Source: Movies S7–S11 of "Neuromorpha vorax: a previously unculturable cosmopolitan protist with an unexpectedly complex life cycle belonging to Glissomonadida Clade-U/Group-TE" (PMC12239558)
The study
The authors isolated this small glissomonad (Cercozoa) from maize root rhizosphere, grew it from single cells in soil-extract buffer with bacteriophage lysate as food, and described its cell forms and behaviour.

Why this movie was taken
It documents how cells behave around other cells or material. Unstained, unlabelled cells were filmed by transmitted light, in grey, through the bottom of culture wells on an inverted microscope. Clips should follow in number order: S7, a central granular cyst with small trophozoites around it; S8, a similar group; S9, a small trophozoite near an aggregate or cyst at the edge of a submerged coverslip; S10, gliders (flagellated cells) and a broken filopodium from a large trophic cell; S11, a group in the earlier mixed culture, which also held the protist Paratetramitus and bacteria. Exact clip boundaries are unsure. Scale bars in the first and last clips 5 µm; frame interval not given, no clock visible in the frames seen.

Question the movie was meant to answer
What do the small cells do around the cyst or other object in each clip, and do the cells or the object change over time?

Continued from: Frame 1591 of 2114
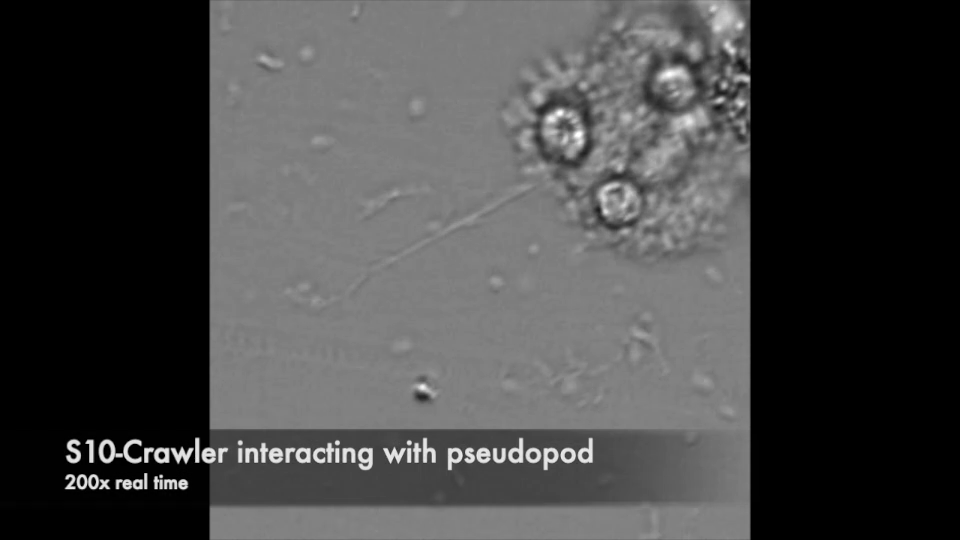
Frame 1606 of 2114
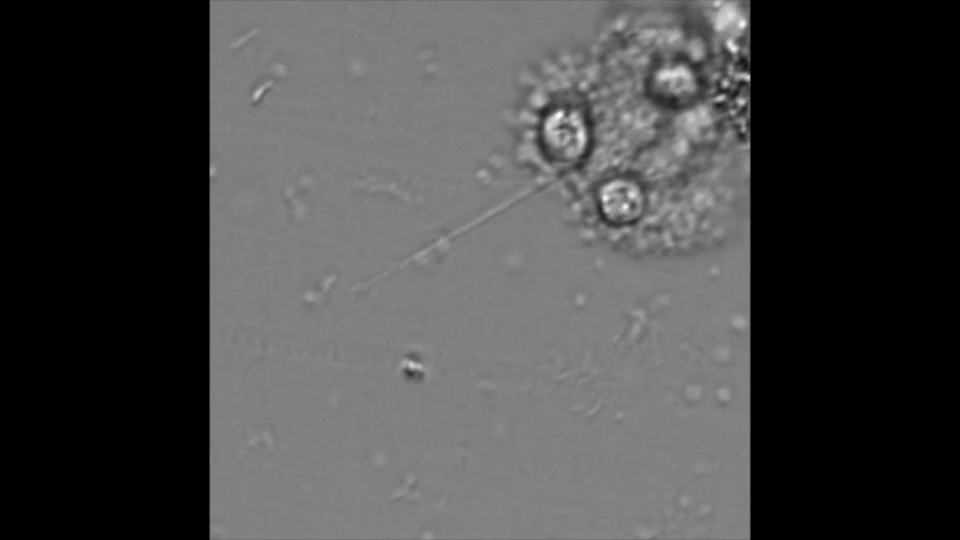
The filopodium stays extended and straight, but its "forked" end now looks partly separate. Over probably one to two minutes, the irregular distal piece moves outward, then back, while changing its tilt and shape. A gap to the filopodium's end opens, nearly closes and opens again. This piece is probably debris or a bacterium, loose or held by a thread too faint to see. I may therefore have overstated tip forking and lengthening. A break is possible, but focus could also hide the join.

The main swelling edges outward and then stalls, with another small body later beside it. It could be cytoplasm or membrane moving along the filopodium, or something stuck to it. The proximal end traces back to the edge of a rounded refractile cell, which probably owns the filopodium.

The compact refractile body wobbles, turns and ends slightly nearer the filopodium without touching it, so passive jostling is the simplest reading. The deepest rounded cell in the mass begins to show a shallow notch in its upper edge, consistent with the start of division.

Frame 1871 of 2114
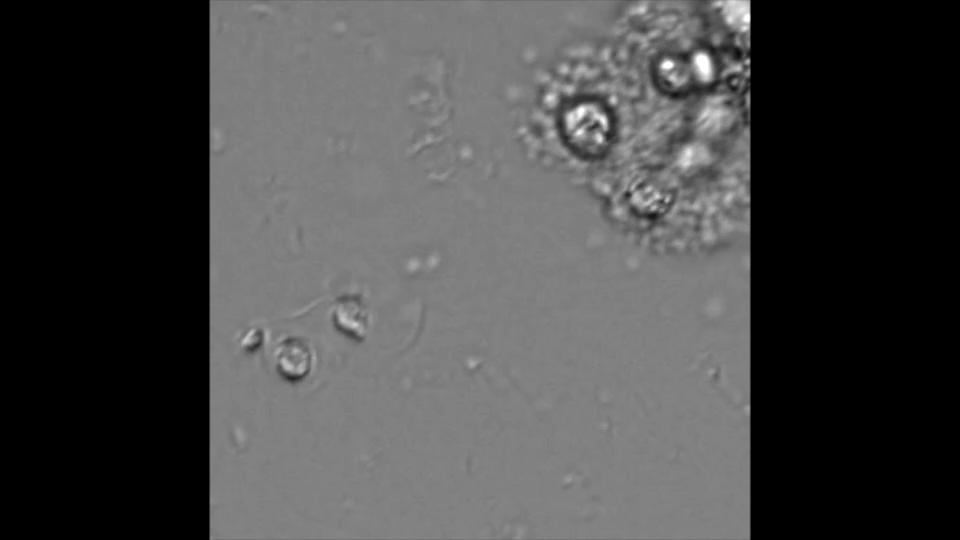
The long filopodium reaches the refractile body, attaches to it, and then comes away from the trophic cell that made it. After a fine arm grows from its tip, the end meets the body about six minutes into this interval. Within about another minute and a half the base is free, with a blunt end just short of the mass, while the tip still holds. The straight piece pivots on the body, then folds into a V and fades over perhaps ten to fifteen minutes, probably through disintegration. Loss of the base with the far end held fits a break or release under tension, and the steady hold suggests adhesion to a captured particle.

Flagellated gliders then visit. Spindle-shaped cells with a thread at each end pass by, and one stops at the refractile body, about half its own length, and stays against or beside it for several minutes with little net travel. It is probably the title's "crawler", handling the remnant or the body. A second circles, stops beside the first, and both round up with threads still visible. Scavenging is possible, but uptake is not seen.

Meanwhile the deepest rounded cell in the mass divides: a furrow cuts it into two bodies within about five minutes, while its neighbours keep their shape. The lower rounded cell loses its crisp outline, through a change in depth or condition.

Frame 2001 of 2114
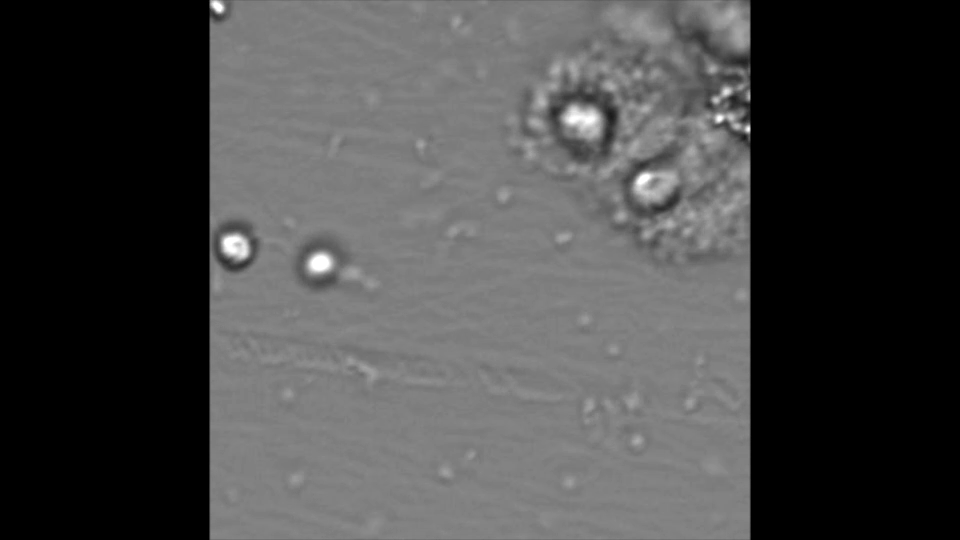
The two visitors settle as rounded cells and then shift, while the daughters of the divided cell leave the mass one after the other. Over the first minutes the refractile body drifts away from the visitors and out of view, so neither has taken it in. Both cells stay near the old site for probably ten minutes, smooth and round with short reorienting threads, which fits gliders changing toward a trophic form. One then moves about two and a half cell diameters and the other less than one, so their spacing grows by about half. They turn bright and lose detail as surface scratches sharpen, so they may lift off the floor and be carried by a current. Neither visibly swells.

In the mass, the paired daughters first turn and move relative to each other. One elongates and moves off, then about two minutes later the other goes too, while the rounded neighbours stay in place. A flagellated cell is seen close to the mass in between. This fits release of gliders after division, as the authors' clip of a cluster releasing gliders describes.

A thin, straight process appears at the lower edge of the mass, reaches about 1.5 to 2 small-cell diameters and disappears within minutes. The lower rounded cell regains its crisp outline, so its earlier blur was probably depth.

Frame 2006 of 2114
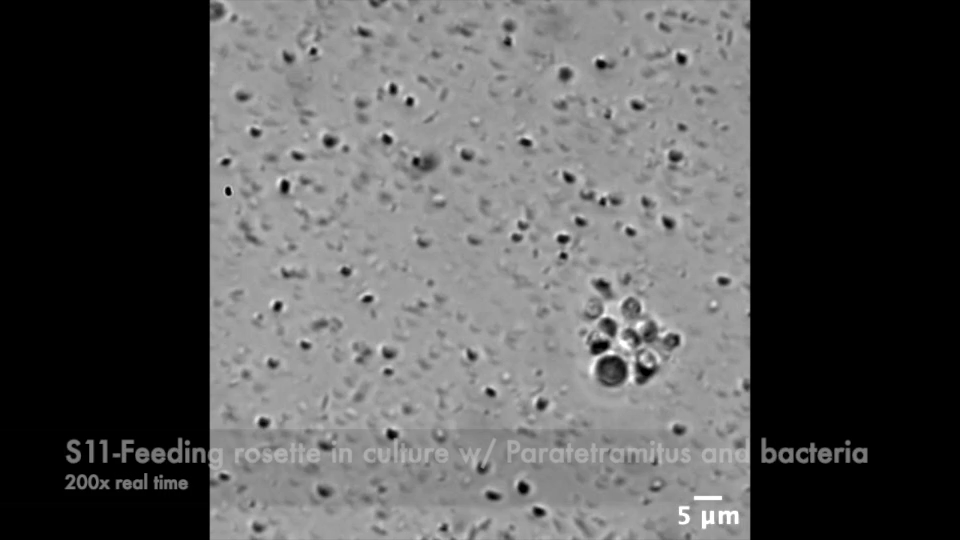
The movie has now cut to S11, where a cluster sits among abundant bacteria in the earlier mixed culture, so this is a new group and not a change in the S10 cells. About ten rounded cells, mostly near 4 µm wide, pack together, with a larger round body of about 6 µm at their edge. That body has a sharp outline and an even, dark interior, so it could be a cyst of either protist or a large trophozoite. *Paratetramitus* is an amoeba-forming heterolobosean, but shape alone does not identify it here.

Many dark bodies of about 2 µm and fainter rods fill the surroundings. The rods are probably bacteria; the darker bodies could be bacteria or very small protists. Prey is therefore plentiful, yet these cells are grouped, which fits a shared food item or simple adhesion. "Feeding rosette" is the authors' reading: the cells do not form a clear ring, no threads are resolved, and nothing visibly shrinks in these first few frames.

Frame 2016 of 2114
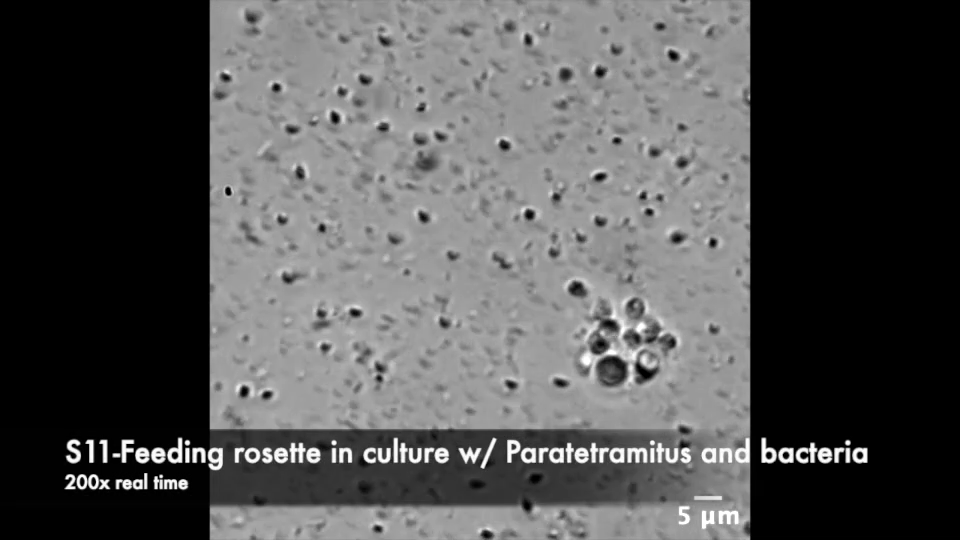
The cluster holds together while its surroundings are in constant motion, so its members are probably attached to one another or to a shared object. Over what is probably about a minute, the large round body and the cells beside it keep their positions and sizes, with only slight shifts among the cells on one flank. Many of the 2 µm dark bodies appear to move a few micrometres in different directions within seconds, which fits Brownian jostling or slow motility, while most of the fainter rods and clumps stay put, probably stuck to the well floor.

The cell at the outer edge opposite the large body is the exception. It slides about 4–5 µm sideways and comes to look rounder, yet stays near the group. It could be swinging on a filopodium too fine to see, or starting to leave. A bright body appears late beside the large one, as an arrival or a neighbour changing depth. No prey shrinks, so feeding remains unshown here.

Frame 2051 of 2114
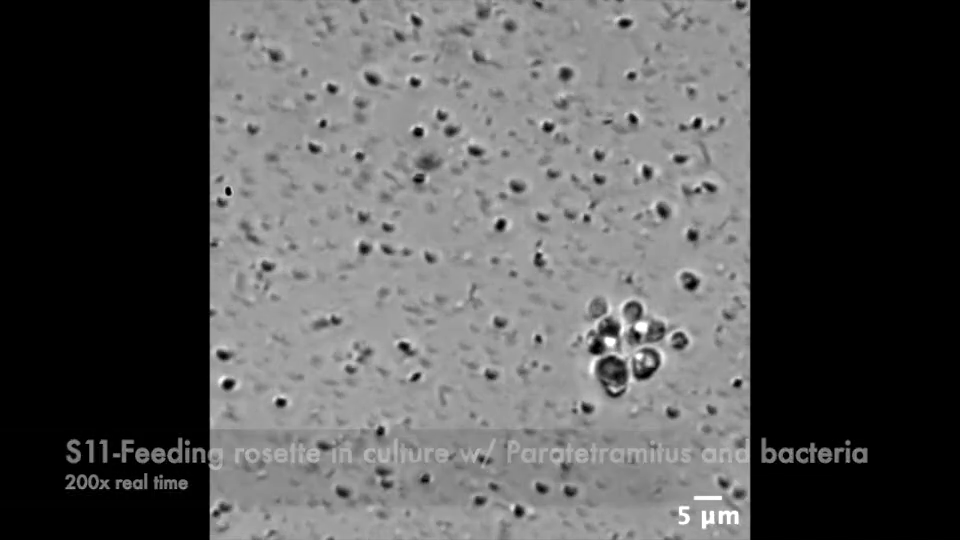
The cluster keeps its core but exchanges partners at its edge, so its members are more loosely attached than they first looked. Over the first two to three minutes of this interval, a pale body at the flank of the large round body shuttles around it: to one side, to the underside as a round cell, back to the side, then again to the underside, where it stays pressed as a bright crescent. Only one such body is visible at a time, so it is probably a single small trophozoite testing the surface before it settles, perhaps held by a fine filopodium. The large body now looks less round and more granular, probably because the crescent overlaps it. A clear lobe put out by a *Paratetramitus* amoeba would be another reading, but the crescent began as a separate body.

A dark rounded cell appears on the opposite flank early, touches the edge of the group, then moves outward and stays near it. It may be the outer cell I saw sliding earlier, working its way around the group in the same manner. A small neighbour also loosens slightly. The surrounding small bodies still change places within seconds without piling up on the cluster, and no prey visibly shrinks, so feeding remains the authors' reading here.

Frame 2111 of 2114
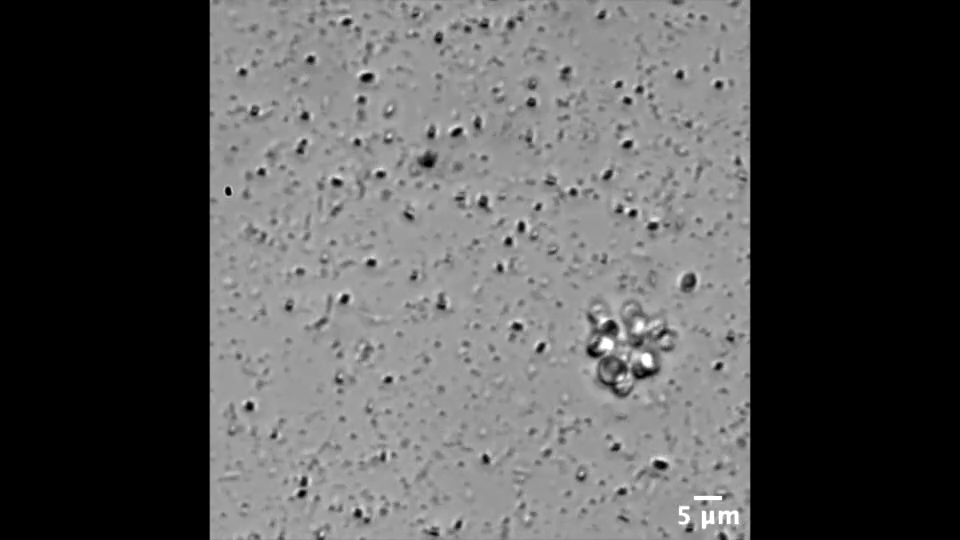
The rosette stays anchored while a large amoeba, probably *Paratetramitus*, crawls through the field and leaves. Over probably seven minutes, this is the one fast event. The amoeba, about 21–28 µm long with broad lobes and a clear vacuole, covers about 65 µm in a little under two minutes, roughly 0.6 µm per second, and is then gone. That speed fits actin-driven crawling, as in other heteroloboseans. It comes no closer than about 40 µm to the cluster in these views, and neither responds visibly. It probably grazes bacteria, but engulfment is not resolved.

The bright crescent under the large round body now appears as a separate rounded cell, which weakens my *Paratetramitus* lobe reading. The large body looks round again, so its earlier irregularity was probably overlap or focus. The small outer cell on the opposite flank moves about 2–3 µm inward, consistent with a loose tether. The large body does not shrink or empty as the S7 centre did, so S11 shows durable grouping, with feeding still inferred.

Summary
*Neuromorpha vorax* trophozoites anchor to larger bodies by thin processes, best read as filopodia, and in two clips the attached target shrinks. Times are frame numbers; durations assume 200x playback at ordinary rates. In S7 (frames 1 to before 421, perhaps 45 minutes), the packed centre empties to a shell, some attached cells enlarge, and about eight of twenty then leave. In S8 (421–666, about half an hour), a flagellated glider circles the rosette; probably the same cell rounds up, tethers and joins. In S9 (671–1501, about 90 minutes), one trophozoite holds a granular body by a thread while it dwindles, branching even while attached, then lets go and probes the water. In S10 (1506–2001, nearly an hour), a long filopodium attaches to a refractile body, comes free of its cell and fades; gliders visit and round up, and a cell in the mass divides. In S11 (2006–2114, over ten minutes), a cluster persists among bacteria while an amoeba passes at a distance. Together these views fit search, attachment, external feeding and release, but transfer of food along a thread is never seen.

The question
The movie answers partly. It shows clearly that small cells tether to and stay with a central body (frames 1–316), that a newcomer can join, probably as a glider (429–529), that cells leave an emptied target (317–377), and that one cell releases a depleted target and searches again (1201–1501). Objects change in two clips: the S7 centre empties (51–421) and the S9 granular body shrinks (671–1466). S8 and S11 centres show no such loss. In S10 a filopodium tip holds a refractile body (about 1665) before its base comes free (1677), and a glider then stays with that body (1833–1857) without visible uptake. Feeding is the best reading of S7 and S9, but lysis, leakage or, in S7, some cell emergence is not fully excluded.

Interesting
1. As the S7 centre loses its units (51–316), the lower trophozoite widens from about 5.0 to 6.1 µm, while another cell stays near 4.4 µm. Trophozoites may digest a subdivided cyst through its wall; a related glissomonad, *Orciraptor*, dissolves algal walls with an enzyme at the contact zone (PMC9721047). The loss is fairly certain, the growth moderately so, the mechanism unknown. Label cyst contents and wall with separate dyes and test whether label enters trophozoites; unattended cysts control for lysis.

2. A glider appears to become a rosette member within minutes (429–529), and S10 gliders also stop and round up (1833–1905). Contact with food or feeding kin may trigger the switch. Confidence is moderate, because identity is followed across gaps of about half a minute. Film faster, and offer cysts, particles and empty walls.

3. Swellings sit on the S9 thread during attachment, some at new branch points, and persist on searching filopodia (936–1501). They may be cytoplasm or membrane packets that supply growth, and not necessarily food. Confidence is low to moderate. Use fast imaging with membrane dye and labelled prey, and actin or microtubule inhibitors, to find their direction, contents and motor system.

